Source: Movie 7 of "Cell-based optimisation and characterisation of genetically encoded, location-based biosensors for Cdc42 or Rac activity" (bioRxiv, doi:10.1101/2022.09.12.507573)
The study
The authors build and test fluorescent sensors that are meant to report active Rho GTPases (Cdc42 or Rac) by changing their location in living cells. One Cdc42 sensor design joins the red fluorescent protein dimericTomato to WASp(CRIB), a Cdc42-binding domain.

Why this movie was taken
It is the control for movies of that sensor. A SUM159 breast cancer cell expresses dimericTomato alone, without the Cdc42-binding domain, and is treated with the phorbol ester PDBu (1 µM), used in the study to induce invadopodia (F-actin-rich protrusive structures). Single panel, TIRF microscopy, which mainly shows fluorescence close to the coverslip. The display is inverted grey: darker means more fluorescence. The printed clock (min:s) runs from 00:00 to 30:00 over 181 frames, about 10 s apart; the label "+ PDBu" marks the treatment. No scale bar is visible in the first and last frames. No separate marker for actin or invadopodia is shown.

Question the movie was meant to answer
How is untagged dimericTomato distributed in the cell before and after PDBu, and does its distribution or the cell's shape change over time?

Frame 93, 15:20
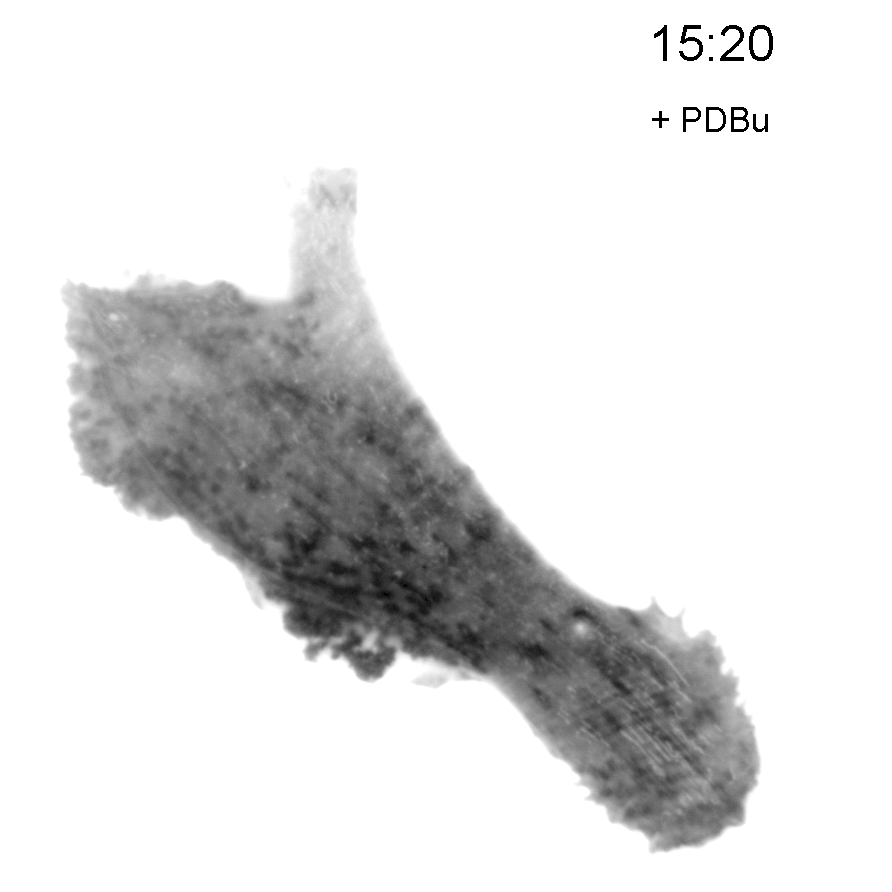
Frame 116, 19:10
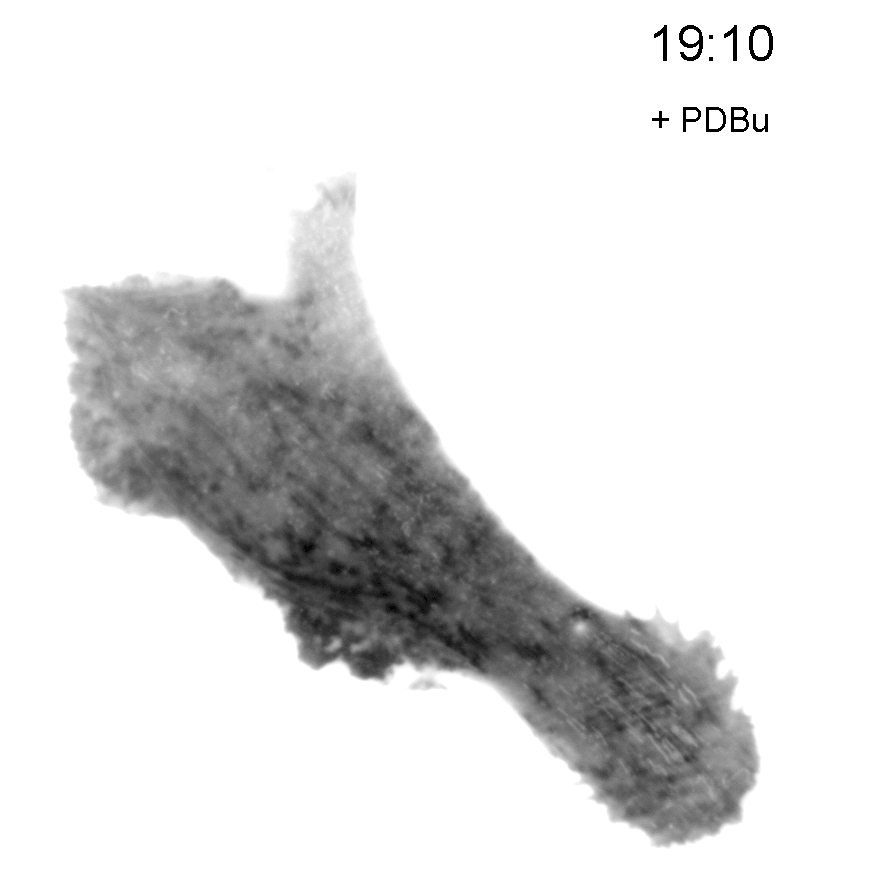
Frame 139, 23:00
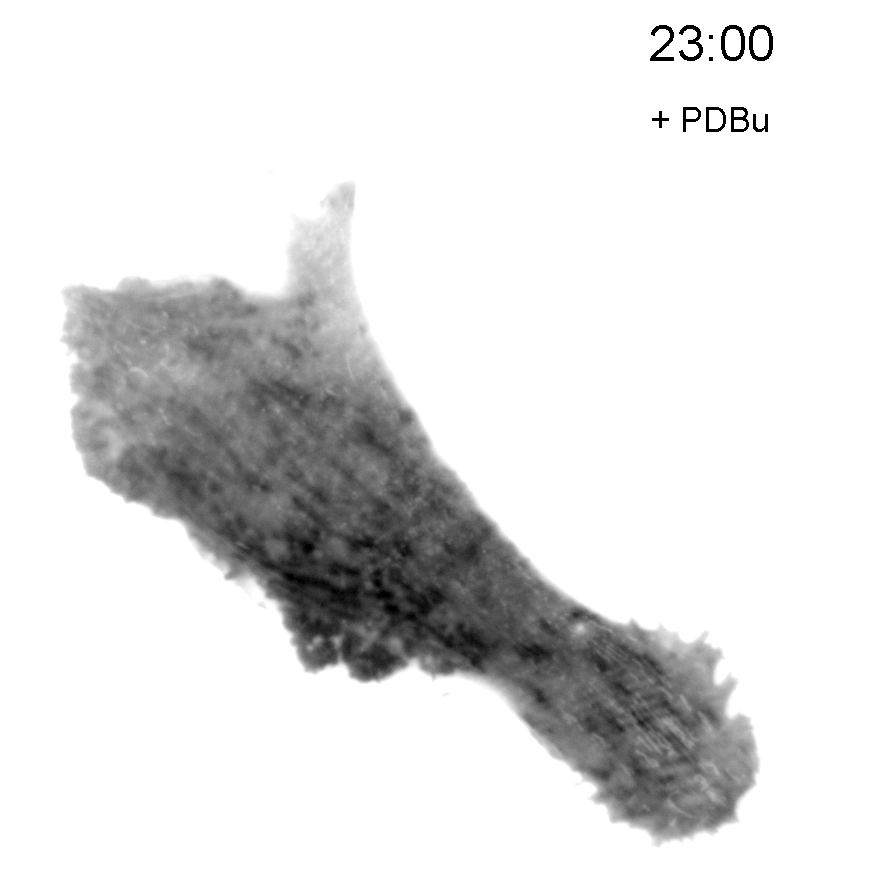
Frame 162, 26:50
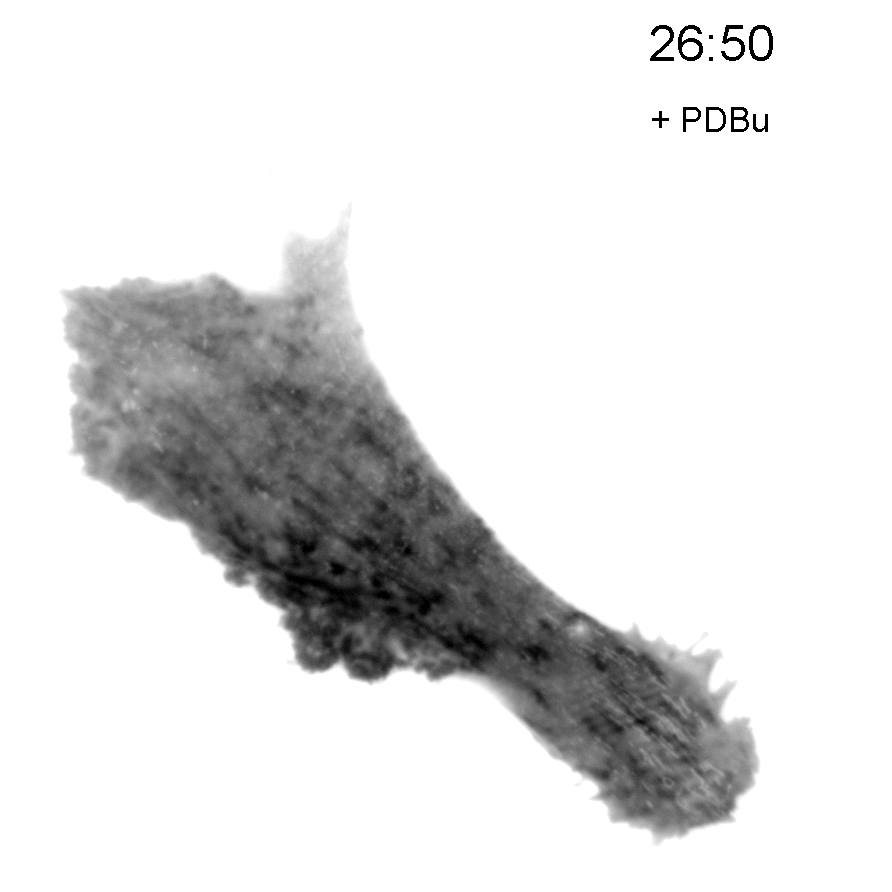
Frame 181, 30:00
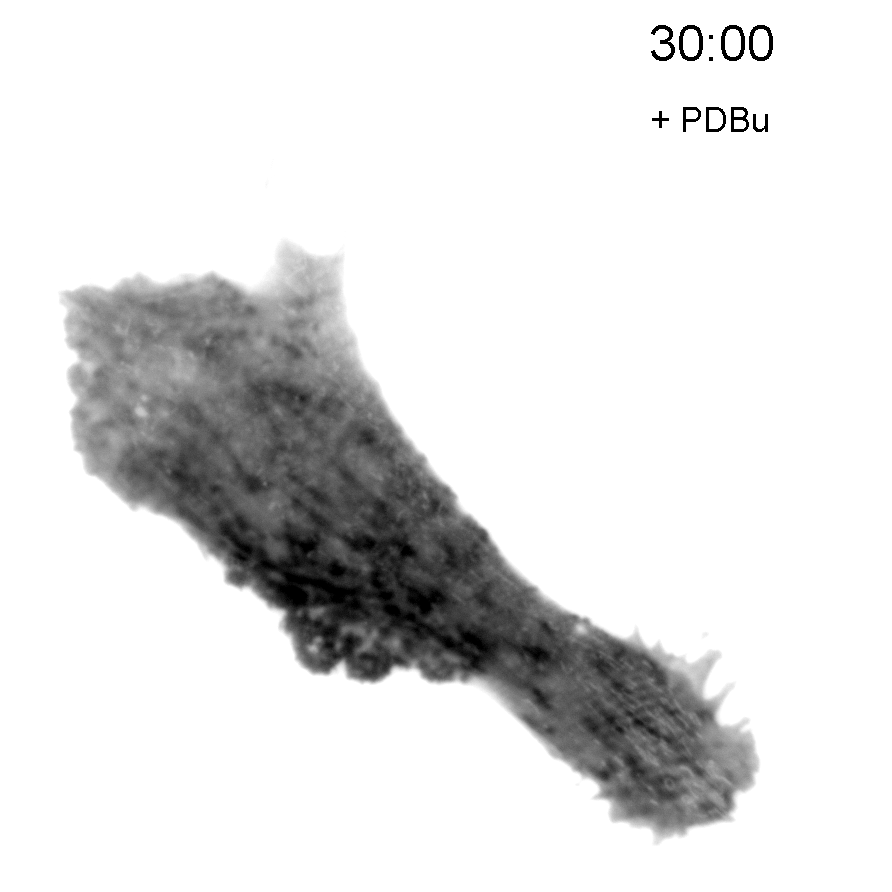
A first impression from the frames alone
Pale holes with dense rims open, close and reappear inside lobes of fixed outline. Within lobes whose reach hardly changes, small pale holes and clefts shift between sampled frames, and some become nearly round with a dense rim (clear near frames 139-155 and again at 175-181). A freely diffusing protein should fill an open compartment evenly, so something excludes it or lifts the underside locally. Candidates are macropinocytic cups or vesicles, closed-over ruffle folds, lifted membrane, or actin-dense cores of podosome- or invadopodium-like structures. The last is notable: an actin-rich core could appear as a hole in this control, so searching only for dense dots could miss it.

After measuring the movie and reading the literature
Pale gaps persist inside newly formed cell lobes
In one drug-treated breast cancer cell, small pale patches stay and flicker inside newly formed lobes; about half of the lasting ones lie where the advancing edge had enclosed a gap, so they are probably places where the cell is still off the glass, but this one-colour movie cannot rule out other causes.

What could not be tested comes first. No membrane, dextran or actin channel exists, so the cause of the pale spots cannot be settled, and untagged dimericTomato was filmed in only one cell.

After PDBu, the concave margin of this cell throws out ruffles that settle into rounded lobes. Pale spots inside them are real: 2.0 per 1000 px against 0.19-0.36 in nearby body when scaled to local brightness, with 3-4 times the body's fluctuation and no link to body brightness. The outline is almost fixed from frame 109 (IoU 0.94-0.96).

The description needs narrowing. The spots are mostly stationary and vary in depth: one is detected for 45 consecutive frames, others for 8-21. One site truly reopens. A dense rim is absent in 5 of 8 persistent spots, negligible in 1, and possible in 2 that lie near the lobe edge.

Their history is the most useful clue. From about frame 62, white gaps lie between the body and ruffles that have landed ahead of it; the ruffles merge and the gaps turn grey. Four of eight persistent spots spent at least six frames in an enclosed gap, three never did. The early brightness map predicts the late one (Spearman 0.70; 0.59 after removing edge distance and position; 0.55-0.58 after high-pass filtering, beating 58 of 58 displaced maps). Against this, only 4 of 8 spots lie in the early gap, where 36% would by area, and the correlation reverses in the outer left lobe (-0.47). So gap closure explains the right lobe and seams better than the outer left lobe.

Similar gaps or mottling are seen in lobes of 2 of 3 sensor-expressing cells in Movies 5 and 6. These show that the shape change recurs, not that the untagged protein repeats it.

I infer incompletely closed or lifted membrane (55%), overlapping with macropinocytic cups (22%), since ruffle collision makes macropinosomes in macrophages and a phorbol ester promotes dextran uptake in HeLa cells expressing gamma-PKC. Actin cores (10%) remain possible without specific support.

The paper shows this cell and its lobes in Fig 7C but says only that the control does not accumulate; Fig S5F adds two control cells too small to judge. What is left as new is small: a TIRF view, in one cell, of a familiar ruffle-closure pattern. A volume or membrane marker beside the sensor would show whether lobe texture reflects Cdc42 or shape.

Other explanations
1. Macropinocytic cups or vesicles (about 22%). For: about 1 um size; C-shaped arc at frames 104-115; 2 of 8 spots with a possible rim; phorbol ester promotes dextran uptake in HeLa cells expressing gamma-PKC; ruffle collisions commonly make macropinosomes, so this overlaps with the preferred explanation. Against: the longest-lasting spots stay at one place for minutes; no inward-moving vesicle was seen. Untested: no dextran or membrane marker.
2. Actin-dense podosome or invadopodium cores excluding dimericTomato (about 10%). For: drug, cell line, size; podosomes of 0.4-1 um with an actin core and ring are standard; (368,664) and (326,652) may have a rim. Against: 5 of 8 spots without a rim; 4 of 8 with an enclosed-gap history; irregular or seam-like shapes. Untested: no actin, cortactin or Tks5 channel.
3. Organelles or other excluded structures (about 8%). For: the lobes thicken with time, so organelles could enter. Against: 4 of 8 sites descend from enclosed gaps. Untested.
4. Artefact of focus, noise or display (about 5%). Against: local fluctuation about 3-4 times that of the body and not following it; sharpness changes slowly, 0.83 to 1.13. For: contrast does rise late (mean 131 to 157, black-clipped pixels 0 to 1507), which exaggerates the late holes; lobe pixels next to a dim edge are also more sensitive to small movements.

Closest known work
Nearest opened: PMC8355319 (passages read): in macrophages, lattice light-sheet shows most macropinosomes form by collision of adjacent ruffles, and unsealed ones collapse. Same: ruffles meet and enclose space. Differs: 3D, membrane and PI3K probes, other cell type. Left as new: only a TIRF view, in one PDBu-treated SUM159 cell, of a soluble protein showing pale sites where ruffles had closed.
PMC3978357 (passages read): the phorbol ester TPA promotes dextran uptake in HeLa expressing gamma-PKC. Differs: cell, endpoint assay.
PMC4370635 (passages read): ventral cortactin rosettes in MDA-MB-231 by TIRF, often merging with the peripheral membrane. Differs: cortactin label, no soluble-protein holes.
PMC10234108 (passages read): published source paper.
PMC3423073 (abstract in search only): podosome core and ring, 0.4-1 um, in microglia.
PMC9794838 (Kreider-Letterman 2023): not in the open collection, not read; could contain the actin-labelled comparison.

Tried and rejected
Noise, focus or global flicker as sole cause. 'No dense rim anywhere': my first profiles of four chosen spots showed none, but scoring all eight gave two with a possible rim, so that claim is withdrawn. 'Spots descend from early gaps': as a claim about every spot this failed, 4 of 8 against 36% expected; kept only as a regional tendency. First autocorrelation included clear background; redone with eroded masks (lag 1, 0.90-0.91 in lobes, 0.97-0.98 in body). Automatic tracking of the arc's dark centre jumped between positions, so no lifetime is claimed. Automatic enclosed/filled state in Movie 6 was unstable; only the visual reading is kept. Searches for soluble protein excluded from invadopodial cores found none in titles or abstracts, which is not proof of absence.

